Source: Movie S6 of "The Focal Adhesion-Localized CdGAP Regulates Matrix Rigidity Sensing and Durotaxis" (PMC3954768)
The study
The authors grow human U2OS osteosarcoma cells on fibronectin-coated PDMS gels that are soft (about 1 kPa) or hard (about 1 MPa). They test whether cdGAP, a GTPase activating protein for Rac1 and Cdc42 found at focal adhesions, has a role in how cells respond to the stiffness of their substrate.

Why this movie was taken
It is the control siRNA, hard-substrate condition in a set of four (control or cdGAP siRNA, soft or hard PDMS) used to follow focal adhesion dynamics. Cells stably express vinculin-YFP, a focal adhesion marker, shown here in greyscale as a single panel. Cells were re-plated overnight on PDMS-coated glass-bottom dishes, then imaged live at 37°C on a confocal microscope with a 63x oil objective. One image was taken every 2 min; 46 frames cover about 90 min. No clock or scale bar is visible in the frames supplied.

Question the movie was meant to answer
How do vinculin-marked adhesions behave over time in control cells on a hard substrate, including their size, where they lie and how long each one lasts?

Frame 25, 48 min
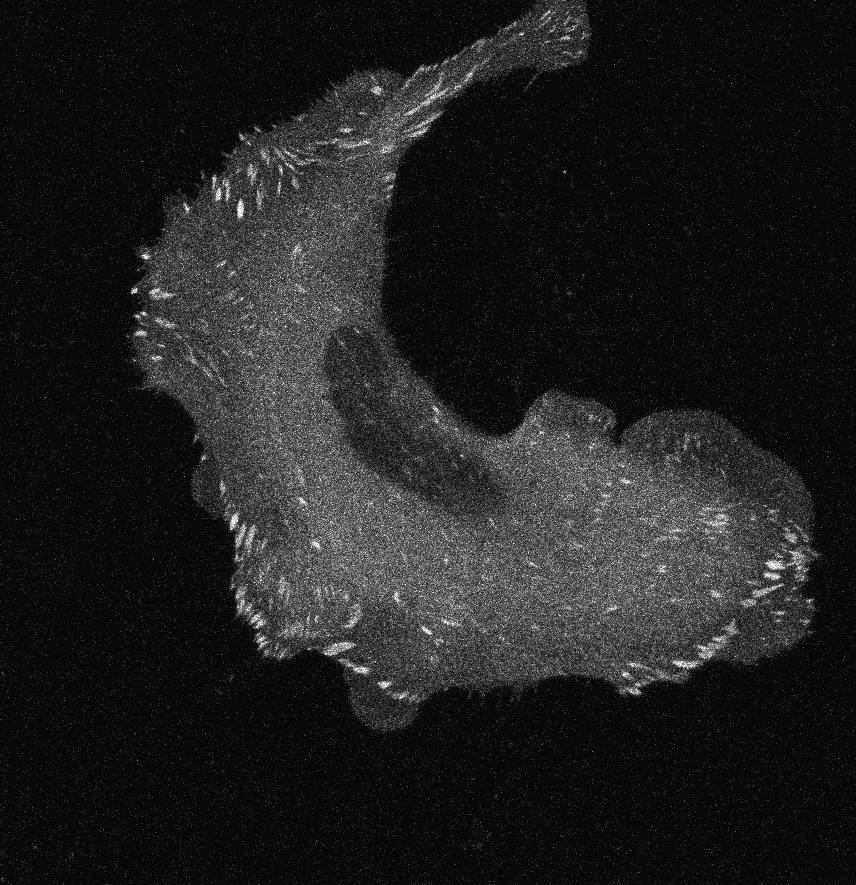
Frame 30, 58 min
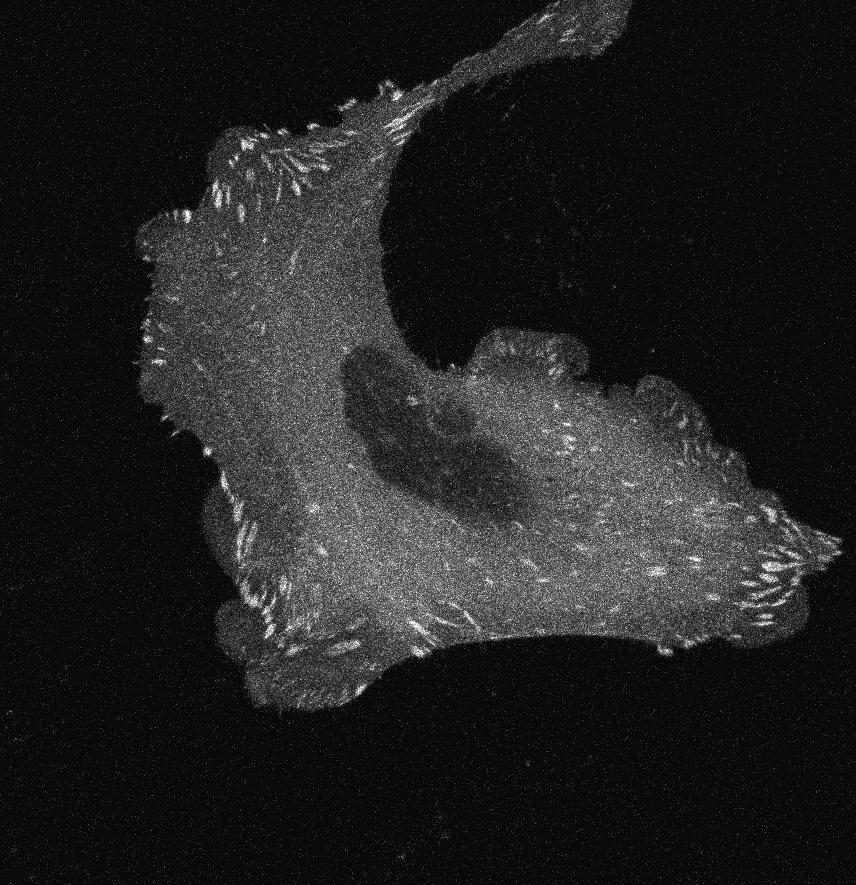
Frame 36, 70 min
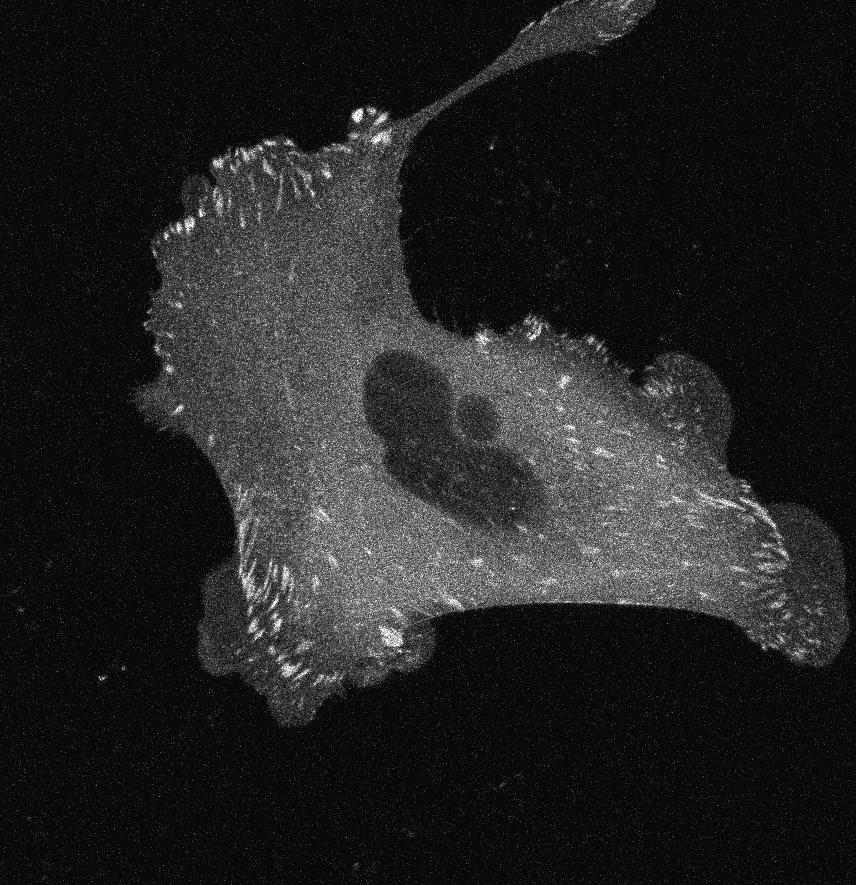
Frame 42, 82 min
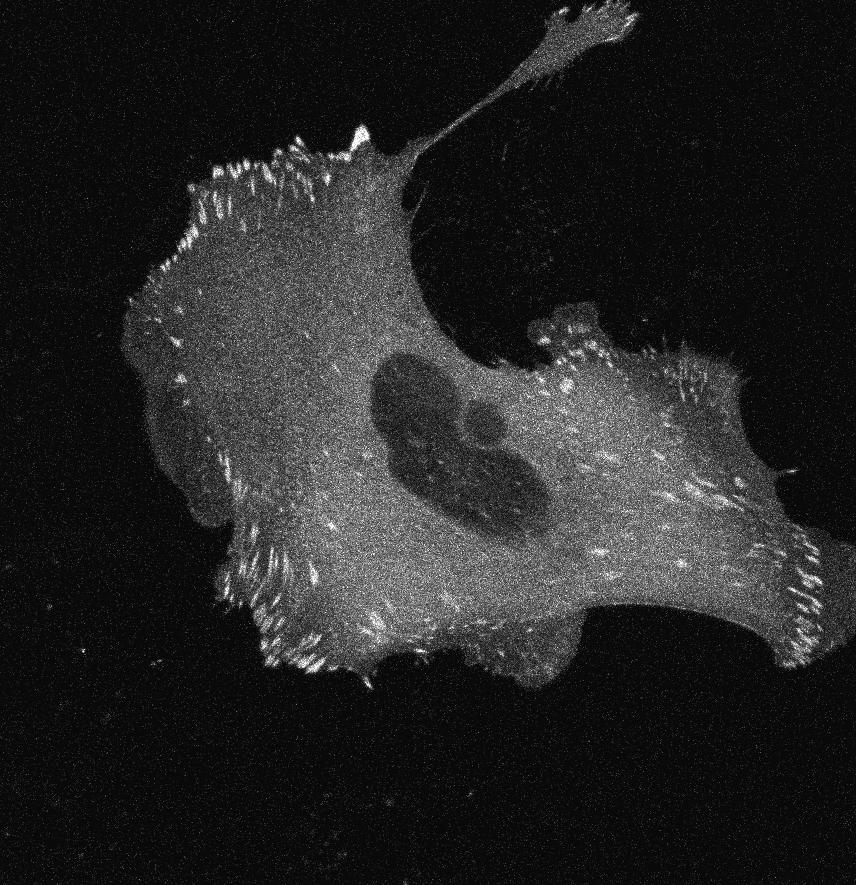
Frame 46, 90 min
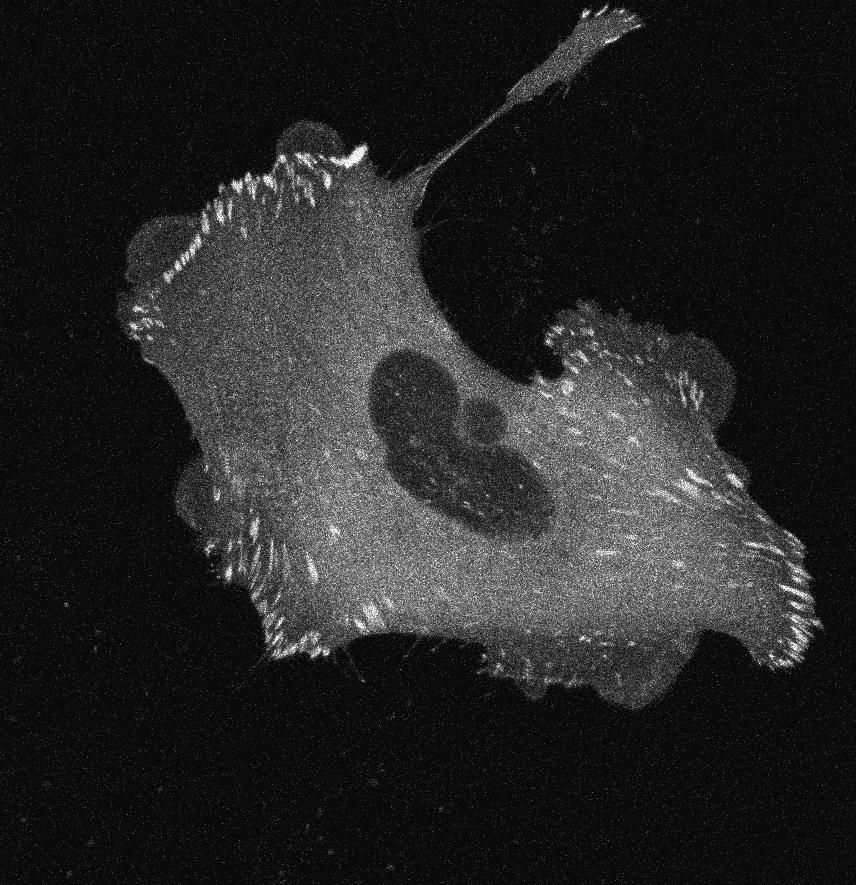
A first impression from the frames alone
Protrusion re-covers the taut arc only from its anchored end, as if unzipping it. Seen: the smooth concave arc between the lower-left corner and the right lobe forms at about 56-64 min. No lamella starts from its middle. A small protrusion appears at its left anchor beside the compact adhesion patch (64-70 min), then advances along the arc toward the right lobe until 90 min, while the uncovered part stays smooth. Early in the movie (about 0-6 and 10-24 min) underside bulges seem to shift the other way, toward the lower-left corner, although that earlier reading is less secure. Established: high edge tension and myosin-rich arcs can suppress protrusion in other cells. Inference: an arc under tension may be non-permissive, so protrusion enters only where adhesions break its continuity, and arc formation may have reset the wave direction.

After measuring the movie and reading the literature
Protrusion sweeps sideways along a smooth cell edge
In one cell, a smooth, inward-curved stretch of edge is re-covered not from its middle but by a thin protrusion that starts beside an adhesion cluster at one end and sweeps sideways for 20 minutes, joined late by a second one from the other end.

What is untested comes first: tension, actin, myosin and Rac1 were not imaged here, so why the arc is silent is unknown. What follows is one arc in one control cell.

The lower edge of this U2OS cell loses its ragged front at about 52-64 min and becomes a smooth inward-curved arc between two adhesion-rich corners. At 64-70 min a thin protrusion appears beside a compact vinculin patch at the left corner. It travels right along the arc until the movie ends, at 27.6 px per frame on average, the same at four thresholds, with single steps of 12-40 px. No lamella starts in the arc's middle. The observation is real.

Parts of the first reading change. From frame 43 the right corner also protrudes leftward, so entry is from both anchored ends. The rear retracts behind the front, so this is a travelling wave. Waves ran both ways along this edge before the arc formed, at 20-37 px per frame. The arc wave lies in that range, though it is faster than the only earlier rightward wave (26.4 against 19.8). So no reset of direction is needed. A thick/thin boundary persists beneath the lamella and steps outward by about 24-35 px as the front passes. Release is not purely local: uncovered arc near the right end drifted outward by 13-16 px before the front arrived, although the arc was still moving inward when the protrusion began.

Where protrusion starts is suggestive. Of 47 fresh protrusions in this cell, 3 began over 30 px from an adhesion, against 12.9 expected by shuffling. The wave began 4-22 px from an adhesion and later crossed edge 31-79 px away. But adhesions lie on the active side of the cell, which the shuffle does not correct. A curvature test of mid-arc starting did not support the claim (3 hits, 4.8 expected), though by eye none was a mid-arc lamella. One automatic event inside an earlier small arc remains unresolved. Overall protrusion is not highest beside adhesions. That starting needs a nearby adhesion while spreading does not is therefore an inference.

By eye, lamellae enter a concave edge from its end in two of four other movies opened, both cdGAP-depleted (S8 clear; S7 less so); S5 and S2 are uninformative. No second control cell shows it.

The source passages and Figs 1-3 report membrane speed, adhesion lifetime and Rac1 activity, not this. Arcs in U2OS cells (PMC8391736) and few lamellipodia at concave edges (PMC12527913) are known. What remains is one clear new case of known behaviour.

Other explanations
1. Arc tension actively blocks initiation (first reader): cannot be separated from lack of adhesions, because the mid-arc edge is both smooth and adhesion-poor. For: the protrusion began (f33-36) while the arc still moved inward, so relaxation did not precede its start. Against: from f39 the uncovered arc drifted outward by 13-16 px at x=680-700 before the front arrived, and still nothing started mid-arc. About 35% as a contributor.
2. True unzipping, the lamella removing the arc as it goes: a boundary persists below the lamella, which argues against removal; whether it is the same structure, relaxing or pushed out by inflowing cytoplasm, is untested. About 15%.
3. Arc formation reset wave direction: against; waves ran both ways on the same edge before the arc formed. About 10%.
4. Chance placement of one protrusion, or general clustering of adhesions and protrusions on the active side: not excluded by the mid-arc count; the adhesion-distance test argues only against random placement. About 30%.
5. Artefact of focus, drift or display: against; continuous frames, threshold-independent front. Under 3%.

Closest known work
Nearest opened: PMC8391736 (passages). U2OS cells form inward-curved actin arcs between adhesions, with myosin IIA and IIB on them, on micropatterns and collagen. Same: cell line and arc shape; in IIA knockouts protrusions are often intersected by small arcs. Differs: nothing in the passages read on an arc being re-covered by a travelling protrusion. 
PMC12527913 (passages): epithelial gap edges crawl by lamellipodia where convex and close by purse string where concave. Same: concave edges disfavour lamellipodia. Differs: epithelial sheets; no sideways entry in the passages read.
PMC3206032 (opening of abstract only): adhesive ventral F-actin waves; related wave, different geometry.
PMC3305346 (opening of abstract only): curvature waves along Dictyostelium edges; lateral waves, but an amoeba.
From memory, not opened, leads only: transversal protrusion waves (Machacek and Danuser 2006; Dobereiner 2006) and actomyosin bridges between adhesive contacts (Rossier 2010); searches did not return them.
Left as new: only the sideways entry of a wave onto an adhesion-poor arc from its anchored ends, in one cell.

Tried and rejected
Curvature-based mid-arc test: underpowered, 3 automatic hits against 4.8 expected, does not support the claim. The same detector also found a fresh event at f7, x=340, y=662, displacement 11.7 px, which lies inside the earlier, smaller lower arc of frames 5-9; it was outside the test's mid-arc windows and I did not resolve it, so that earlier arc is not counted as a second case although by eye it closes from both ends. First front tracker jumped between features and was replaced. 'Reset of wave direction' rejected. 'Left end only' rejected. 'Unzipping that removes the arc' not supported. My earlier wording that the boundary moves 'only' as the front passes, and that speeds are equal, was too strong and is withdrawn. Not run: side-matched shuffle, tracking in S7 and S8.

